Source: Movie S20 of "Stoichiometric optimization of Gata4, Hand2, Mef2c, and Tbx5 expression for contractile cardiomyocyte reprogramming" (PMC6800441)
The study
The authors use retroviruses to express four heart transcription factors (Gata4, Hand2, Mef2c, Tbx5) in mouse embryonic fibroblasts, aiming to turn them into cardiomyocyte-like cells. They link the four genes in different orders on one vector, which changes the relative protein levels, and compare the outcomes.

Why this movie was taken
It looks at the sarcomeres of living reprogrammed cells. The fibroblasts come from Titin-eGFP reporter knock-in mice and received the vector with the order Mef2c-Gata4-Tbx5-Hand2 (M-G-T-H). They were grown in induction medium with TGF-beta inhibitors and filmed at day 18 after transduction. Green is Titin-eGFP, which labels the M-bands of sarcomeres. Single panel, epifluorescence microscope, 40X objective. Frame interval, duration and scale are not given; there is no printed clock or scale bar. Many frames in the file are repeats (357 frames, about 96 distinct).

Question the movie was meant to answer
What do the Titin-eGFP-labelled structures in these cells do over time, if anything?

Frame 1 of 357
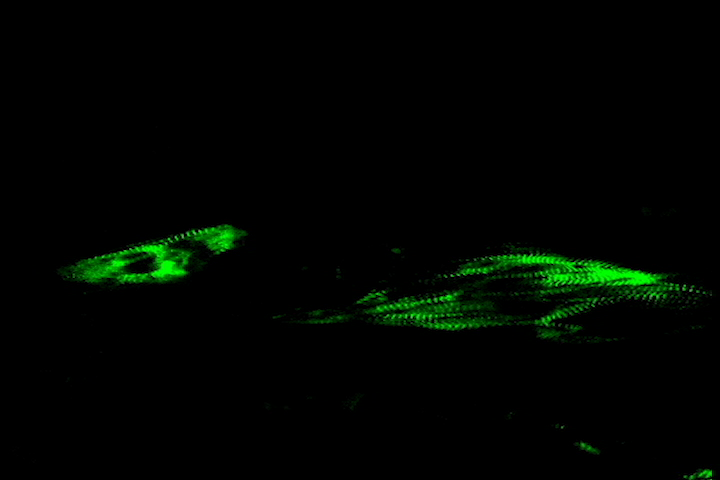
These embryonic fibroblasts have been pushed toward a cardiac fate by Mef2c, Gata4, Tbx5 and Hand2, and by day 18 at least two of them have switched on titin and built it into sarcomeres. Titin runs from Z-disc to M-band, helping to hold myosin filaments centred and acting as a spring. Because the eGFP marks the M-band, each stripe is the middle of one sarcomere, and the gap between stripes reads out sarcomere length. In a working cardiomyocyte, calcium released into the cytosol binds troponin, myosin pulls on actin, and the M-bands draw together, then separate as calcium is cleared.

The larger striated territory, one cell or perhaps closely apposed cells, carries many long myofibrils in regular register, bundling and converging toward its tapered end, probably where they anchor and transmit force. Its neighbour is less orderly: one striated myofibril follows its edge, while much of its titin looks diffuse around a dark oval, probably the nucleus, suggesting less complete assembly, though out-of-focus light could blur stripes. Elsewhere only small titin-positive patches appear; unlabelled cells would be invisible here.

Assembly alone does not prove function. The movie tests whether these sarcomeres shorten, rhythmically and together, which one frame cannot show.

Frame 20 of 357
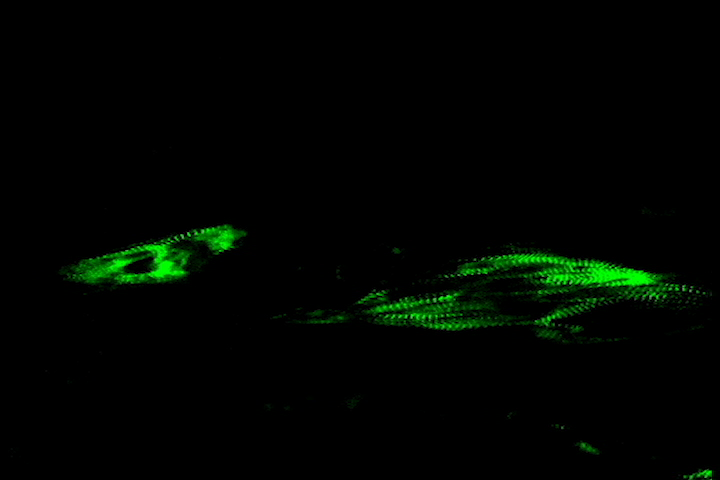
Both titin-positive cells are mechanically active. In the larger territory the forked junction is pulled toward the neighbouring cell by a little under half a sarcomere, while the lower bundle, joined to it by a thin strand, slides the other way toward it. The fork then returns fully to its starting place. Two attached structures moving toward each other is what shortening between them looks like, so this is probably one contraction: calcium-activated myosin pulls, then titin and stretched attachments restore length.

The neighbour moves too. The titin around its probable nucleus and the inner part of its end patch shift away from the larger cell, by roughly a fifth to two fifths of a sarcomere, and by the end the titin above and below the dark oval is displaced in opposite directions. The small distant patches stay fixed, so this is not stage drift.

The displaced regions form parallel bands that cut across myofibrils and diffuse titin alike. Each picture was therefore probably built up strip by strip more slowly than the cells move, as scanned images are (PMC13289718), so a beat appears as a sheared strip and leaning M-bands. Rhythm cannot be judged yet.

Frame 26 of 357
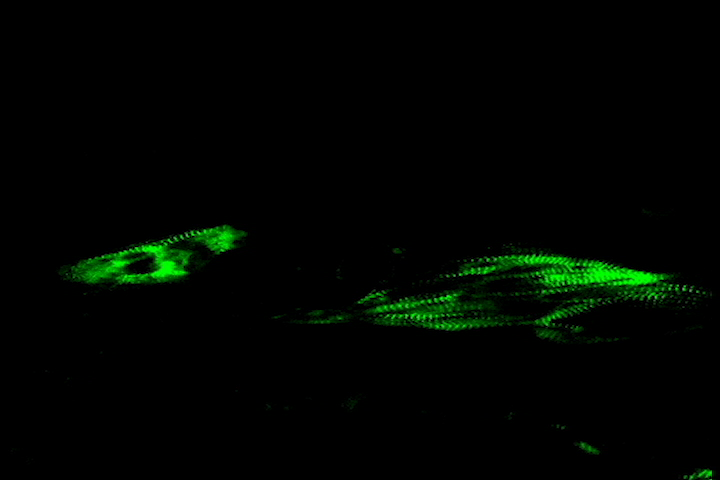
The larger territory relaxes in part while other myofibrils keep moving. Its fork and lower bundle now hold their starting position, as expected where calcium is low and titin and the end attachments set the length. The upper bundle's M-bands, however, shift away from the neighbouring cell and lean differently, so this bundle is probably at another stage of its cycle than the fork, or was recorded at a different moment of the same beat.

The neighbour is not still. The titin above and below its dark oval, displaced a moment ago, goes back to place, which is the recoil expected when myosin detaches and stretched elements re-extend. At the same time the M-bands of its edge myofibril are displaced away from the larger cell by about a quarter of a sarcomere, with the upper part of the end patch following slightly. One striated myofibril therefore seems able to pull on a cell whose other titin is poorly ordered.

Return followed by a fresh displacement means the movement has already recurred, although only one new picture separates these frames and no calcium signal was recorded.

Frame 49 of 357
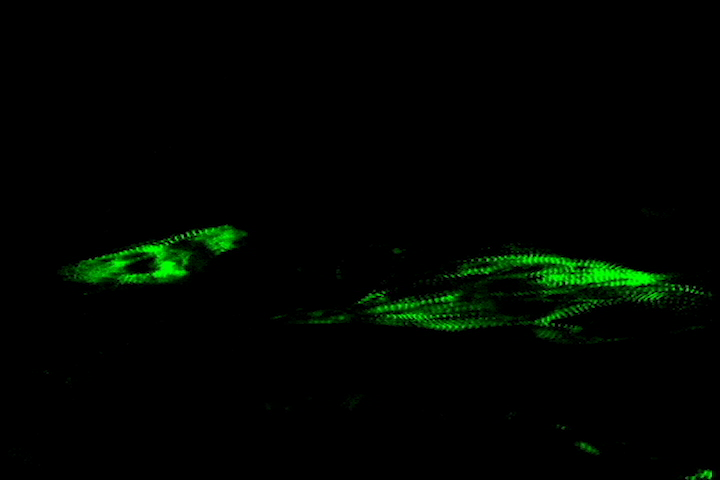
The larger territory's lower bundle contracts, with its two ends pulled toward each other. The part nearest the neighbouring cell moves slightly inward while the opposite part moves toward it by about a third of a sarcomere, shortening this stretch by roughly 3%. The bundle then lets go almost completely and draws in again at the end of the interval. Inward movement from both sides is what sarcomeres shortening in series would produce, and neither drift nor slow creep would give it.

The fork stays in place throughout, and the upper bundle settles, so contraction is visible in only part of the territory at a time. That may mean weak mechanical linkage between bundles, but strips of one picture recorded at different moments would give the same impression.

In the neighbour, the edge myofibril's M-bands are still displaced at first and then return, after which the cell rests for the remaining pictures. Its resting while the lower bundle pulls again gives no sign that the two cells are locked together. Two draw-ins with a release between them are the clearest repetition so far, though their spacing in time is unknown.

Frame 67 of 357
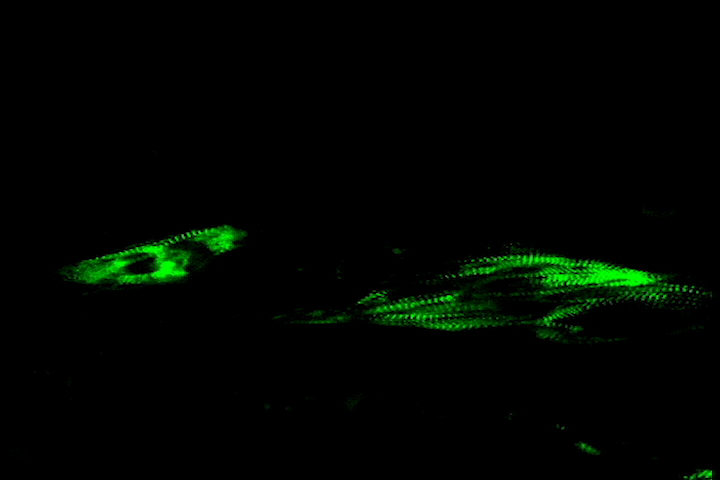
Both cells keep contracting and then reach a common rest. In the larger territory the fork's upper edge is first pulled toward the neighbour by about a third of a sarcomere. Next the fork moves the other way and the short striated piece beside it moves toward it, so this short myofibril shortens between them, while the lower bundle again draws in along much of its length. These pulls in opposite directions fit a junction shared by several myofibrils, each tugging it in turn.

The neighbour then contracts. Its end patch and the titin above the nucleus move inward by about a fifth of a sarcomere, and its edge M-bands lean steeply. M-bands about six samples apart are resolved well enough not to swing by themselves, so leaning is better read as movement during recording than as a sampling effect.

By this frame the neighbour and the lower bundle are back in their resting places, though the fork and the upper and dense bundles remain slightly displaced. Sarcomere register is kept through all of this, as expected if myosin detaches and titin recentres the filaments after each pull.

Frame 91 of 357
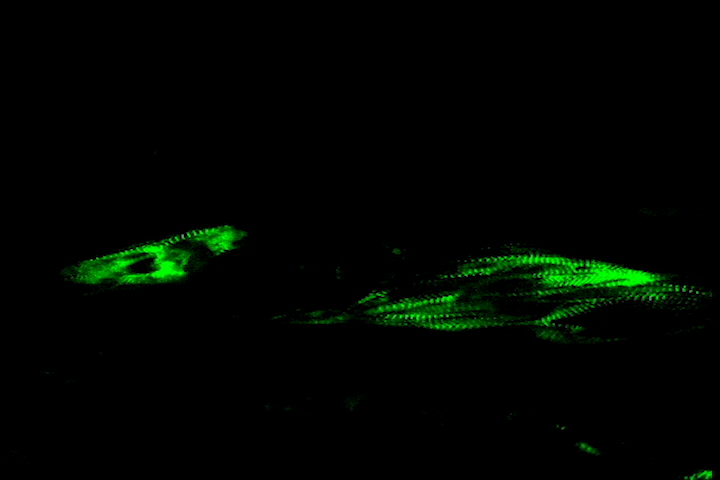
The neighbouring cell contracts repeatedly, and its two ends move inward. First the patch at its end nearest the larger cell, with the titin above the nucleus, shifts toward the cell's middle by about a fifth of a sarcomere. Then that patch recoils and the far end shifts inward instead, and this far-end pull recurs at the end of the interval. Between them the edge myofibril's M-bands slide by about a third of a sarcomere. Both ends being drawn toward the nucleus is direct evidence of shortening, even though this cell has only one well-striated myofibril.

The larger territory is active as well. Its lower bundle draws in twice, in the last picture by roughly 6% over its middle stretch, and the fork is nudged toward the neighbour and comes back. M-bands in the upper and dense bundles lean one way and then the other as these bundles slide.

The sarcomeres stay aligned through every pull and return. Cycling calcium and myosin attachment probably drive this, with titin restoring length, but calcium was not recorded and the intervals between pulls cannot be timed.

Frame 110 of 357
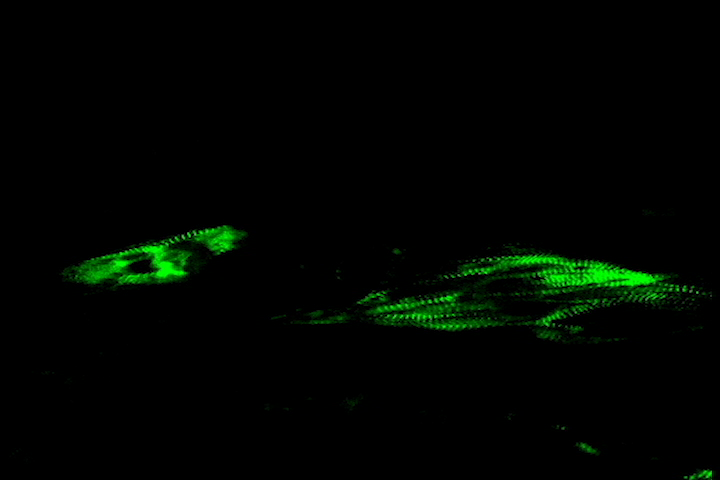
The two cells rest for a while and then contract again, one after the other. At first the neighbour and the larger territory's lower bundle both sit close to their resting positions, the calmest state in this interval, as expected with calcium low and few myosin heads attached; only the upper-to-dense region still shows some leaning M-bands.

The larger territory then makes a small pull: the underside of the lower bundle slides toward the fork by about a quarter of a sarcomere and the upper edge of the fork moves to meet it, while the neighbour remains still. Movement from both sides toward the strand joining them points to local shortening.

In the last picture the fork and lower bundle are back, and it is the neighbour that contracts. Titin at its far end and titin beside the nucleus move toward each other by about a quarter to a third of a sarcomere, shortening the cell body by roughly 3 to 4% at that level. Either cell can thus be caught contracting while the other looks relaxed, so nothing here suggests that they beat as one unit.

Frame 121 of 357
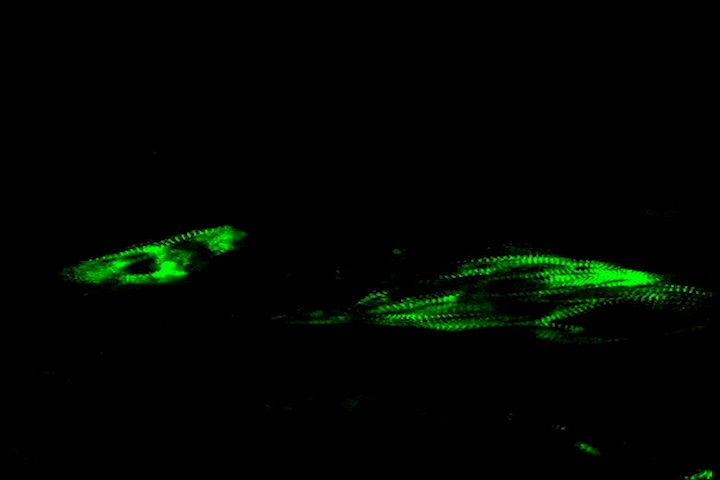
Both cells contract within the same two pictures. In the larger territory the lower bundle shortens strongly: its end toward the neighbouring cell and its opposite end are pulled toward each other, by up to nearly half a sarcomere on a side, and the draw-in shifts from one level of the bundle to another. The fork edges toward the neighbour by only a fraction of a sarcomere and returns, so most of the shortening is taken up inside the bundle rather than at this junction.

The neighbour's far end and the titin beside its nucleus first move toward each other, then the titin along its lower side is displaced inward from the far end by about a third of a sarcomere. This looks like the sarcomeres of its edge myofibril loading a compliant cell body.

The upper bundle is comparatively steady while M-bands in the dense bundle lean and shift, so different bundles are caught at different moments. Since each picture was probably assembled strip by strip, movement in the same picture does not show that the two cells were activated together.

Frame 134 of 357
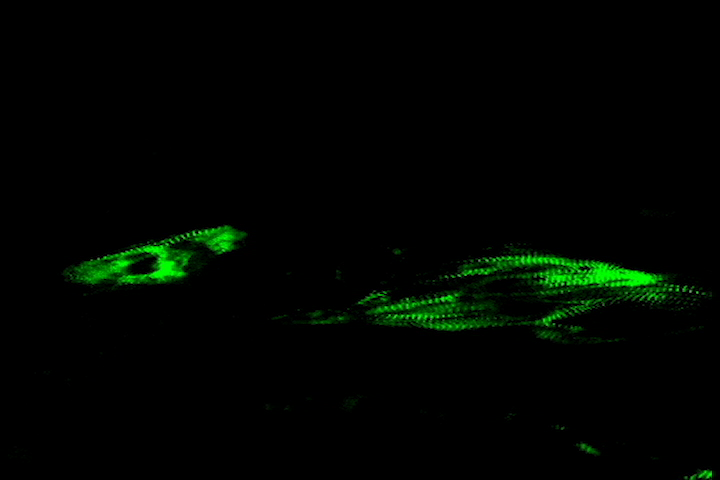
The neighbour keeps contracting while much of the larger territory relaxes. The titin at its far end and along its lower side is drawn inward by a third to nearly half a sarcomere, and the edge myofibril's M-bands lean as they are carried toward the larger cell. In the last picture the pull is seen at the level of the nucleus, where the titin around the dark oval is displaced by about a quarter of a sarcomere and the far end is still held inward. Its single well-striated myofibril therefore moves titin across much of the cell body.

The larger territory's lower bundle, which had been strongly drawn in, is back at its resting length, and the fork and the short striated piece stay within a small fraction of a sarcomere. M-bands in the dense bundle still shift, so the territory is not wholly at rest.

Sustained movement in one cell beside a relaxed bundle in the other argues against tight coupling between them. Calcium was not recorded, so separate pacemaking is only a guess.

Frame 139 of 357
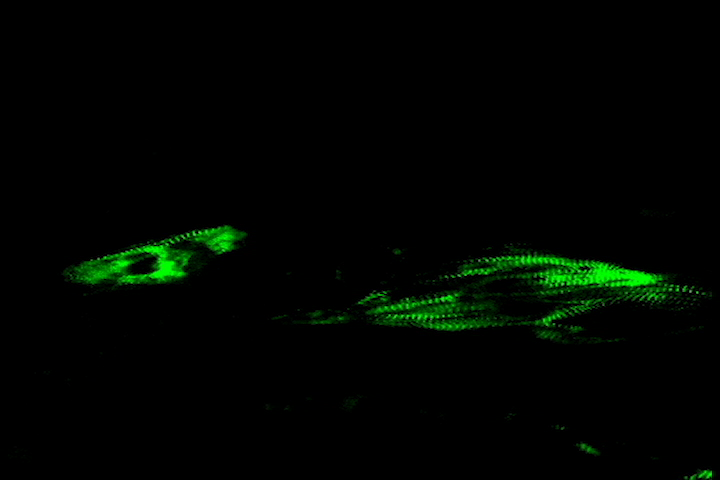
No biological time passes here: these frames hold a single picture, so neither cell can be said to rest or to contract, and the faint change in texture is only image refreshing. The lack of change gives no support for a pause in beating.

What the held picture shows is a moment within activity. In the neighbour, titin around the nucleus sits about a quarter of a sarcomere toward the larger cell and the far end is drawn inward, so this cell is probably caught partly contracted. In the larger territory the fork and the lower bundle are at their resting positions with M-bands in register, as expected with few myosin heads pulling, while parts of the dense bundle are displaced. The next separate picture is needed to see which way these structures go.

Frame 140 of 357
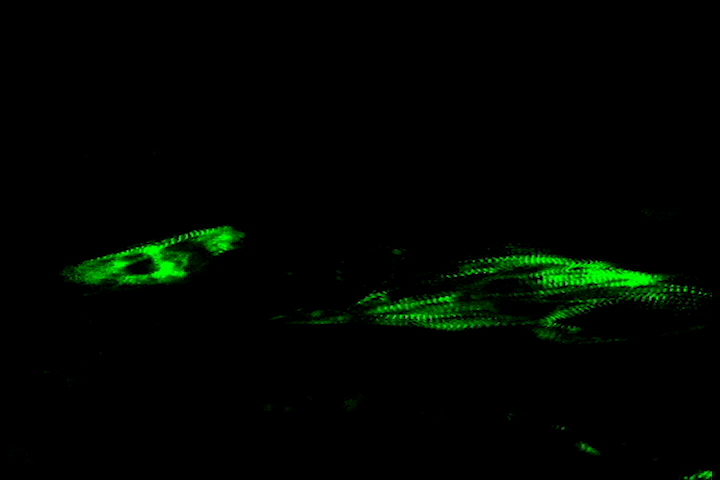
Both cells are caught contracting in this one new picture. In the neighbour, the patch at the end nearest the larger cell is pulled toward the nucleus by about a fifth of a sarcomere, and the titin above the dark oval is dragged toward the far end by a third to a half, while the titin below it hardly moves. The far tip, previously drawn inward, eases back out. Its edge M-bands lean steeply. Such uneven displacement fits a shortening edge myofibril loading a compliant cell body.

In the larger territory the fork moves away from the neighbour by about half a sarcomere, and the short striated piece beside it moves toward the fork, so this small myofibril shortens between them. The upper bundle's free end is drawn inward and a narrow gap opens between the upper and dense bundles near where they converge, as expected if they are pulled unequally and are loosely tied sideways.

The distant patches do not move, so drift is excluded. Simultaneous capture could reflect coupling or chance; one picture cannot tell.

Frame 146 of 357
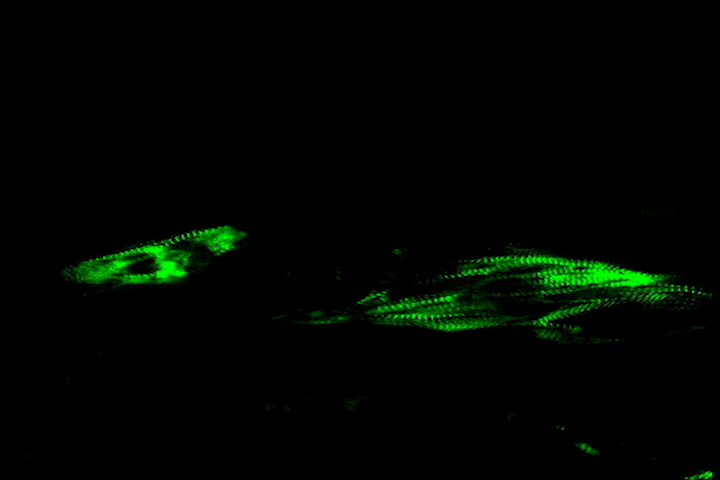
The larger territory's fork swings back and past its resting place, a total movement of nearly one sarcomere, and ends displaced toward the neighbour by a little under half. The lower bundle moves the opposite way, toward the fork, so the thin strand between them is where the tissue closes up, and the angled myofibril is pulled slim and straight. The short striated piece goes part of the way back. The reversal shows the junction being tugged first one way and then the other by the myofibrils that share it, which a slow drift would not do. The distant patches stay put.

In the neighbour, the end patch recoils outward to its resting position, completing its twitch, and the edge M-bands stand upright again. Meanwhile the titin below the nucleus and the far end are drawn inward by a quarter to nearly half a sarcomere, so another pull is already under way or is being recorded at a different level of the same beat.

Pull and recoil in one cell, and reversal in the other, make active contraction much likelier than flicker.

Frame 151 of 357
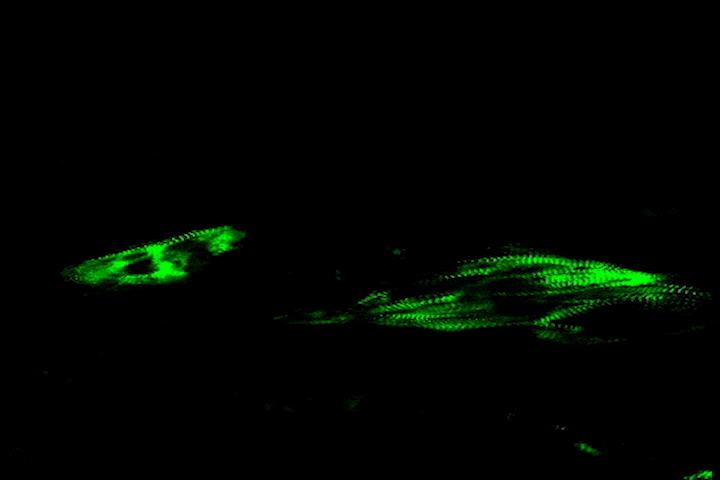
The neighbouring cell contracts again. Its end patch nearest the larger cell is drawn toward the nucleus by about a fifth of a sarcomere, as in its previous twitch, and titin to the right and above the dark oval is pulled away from the larger cell. The edge M-bands now lean the opposite way from before, so this part of the myofibril was moving the other way while it was recorded. The titin below the nucleus, drawn in a moment ago, has returned to place. Repeated inward movement of the same patch is what an active, shortening edge myofibril would cause.

In the larger territory, the fork recoils most of the way from its displaced position, completing a pull and return. The lower bundle draws in at its end facing the neighbour by up to half a sarcomere at one level, so part of the territory relaxes while another part shortens.

The distant patches stay fixed. The facing ends of the two cells both pull inward, away from each other, which fits two independently contracting cells at least as well as one cell dragging the other.

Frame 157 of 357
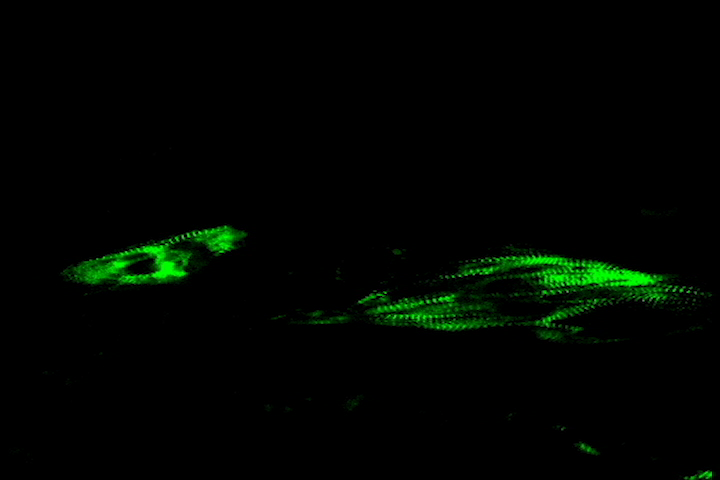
The neighbouring cell relaxes. Its end patch moves back outward by about a fifth of a sarcomere, the titin around the nucleus returns, the dark oval regains its longer outline and the edge M-bands stand upright, so almost every part of this cell is at its resting place together. This is what falling calcium, myosin detachment and re-extension by titin and the attachments would produce, though none of these was recorded directly.

In the larger territory the end of the lower bundle facing the neighbour eases back out and the fork completes its return. The territory is not fully relaxed: the upper part of the lower bundle and the upper bundle are displaced by about a third of a sarcomere, in opposite directions, and M-bands there lean.

The facing ends of the two cells move toward each other while the distant patches are fixed, so drift is unlikely. The neighbour has now pulled and recoiled at the same site more than once, which establishes repeated contraction. It does not establish a regular rhythm or show that the cells are coordinated.

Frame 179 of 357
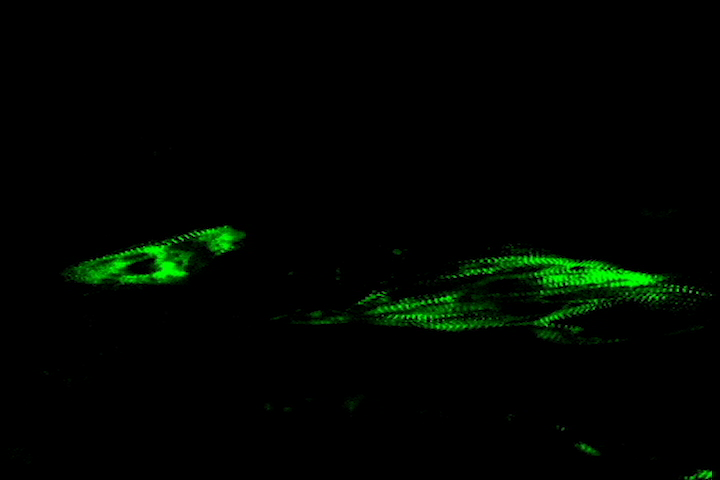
Both cells go on contracting. In the larger territory the lower bundle first draws in from both ends, shortening its middle stretch by up to about 8%, while the fork and the short striated piece beside it move toward each other. Then the pull changes direction: the underside of the lower bundle slides toward the fork and the fork moves toward the neighbour, and by the end the fork sits about a quarter of a sarcomere from rest with the angled myofibril slim and straight. The narrow gap between the upper and dense bundles opens again, so these bundles repeatedly strain unequally, as expected where myofibrils are loosely tied sideways.

The neighbour is nearly at rest in the first new picture, then its end patch is drawn inward by about a fifth of a sarcomere and titin on the other side of the nucleus moves toward it. In the last picture the patch is back, and the edge M-bands lean strongly as they are carried up to half a sarcomere toward the larger cell.

One cell again moves while the other rests, then both move. Sarcomere register survives every pull, and no steady phase between the cells is visible.

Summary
Day-18 reprogrammed cells have built titin into sarcomeres. The larger territory carries many long, registered myofibrils; its neighbour has one well-striated edge myofibril and much diffuse titin. In cardiomyocytes, calcium lets myosin pull on actin, drawing M-bands together, while titin and stretched attachments restore length. Calcium and force were not recorded.

Both cells contract repeatedly. The fork is pulled toward the neighbour and back between frames 1 and 20, and swings by nearly a sarcomere across frames 140 and 146. The lower bundle's ends are drawn together by roughly 3–8% in about a third of the pictures, including those reached by frames 49, 91, 121 and 179. The neighbour's ends move inward by about a fifth of a sarcomere and recoil, clearly at 140–146 and 151–157, but also before frames 20, 67 and 91. The file holds about 30 separate pictures; frames 180–357 repeat the first pass exactly.

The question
The Titin-eGFP structures move: striated sarcomeres shorten and re-extend while keeping register. The strongest evidence is direction. When the lower bundle is displaced, its two ends nearly always converge and almost never separate; the neighbour's body mostly does the same. Distant patches stay fixed. Displacements form bands cutting across fibres, so pictures were probably built up strip by strip more slowly than a beat; leaning M-bands are therefore mostly movement, not poor sampling. Rate and regularity remain unknown, since no time base is given and no period stood out. Movements of the two cells matched no better than chance.

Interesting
First, one peripheral myofibril appears able to shorten a poorly organised cell. Confidence is moderate to high in the movement, moderate in the cause. Blebbistatin, or cutting the edge myofibril with a laser, would test it.

Second, the fork is tugged in both directions by myofibrils sharing it, and a gap opens between bundles at 140 and 179. Loose sideways linkage may let bundles contract unequally, but strip-by-strip recording could mimic this. Confidence is low; fast full-field imaging with a costamere or desmin marker would decide.

Third, the cells are often caught in different states. They may have separate pacemakers. Confidence is low, because neighbouring strips differ in time. Paired calcium imaging with dye transfer would test coupling. In related work, more cells given all four factors than given three organised their sarcomeres (PMC6482135).

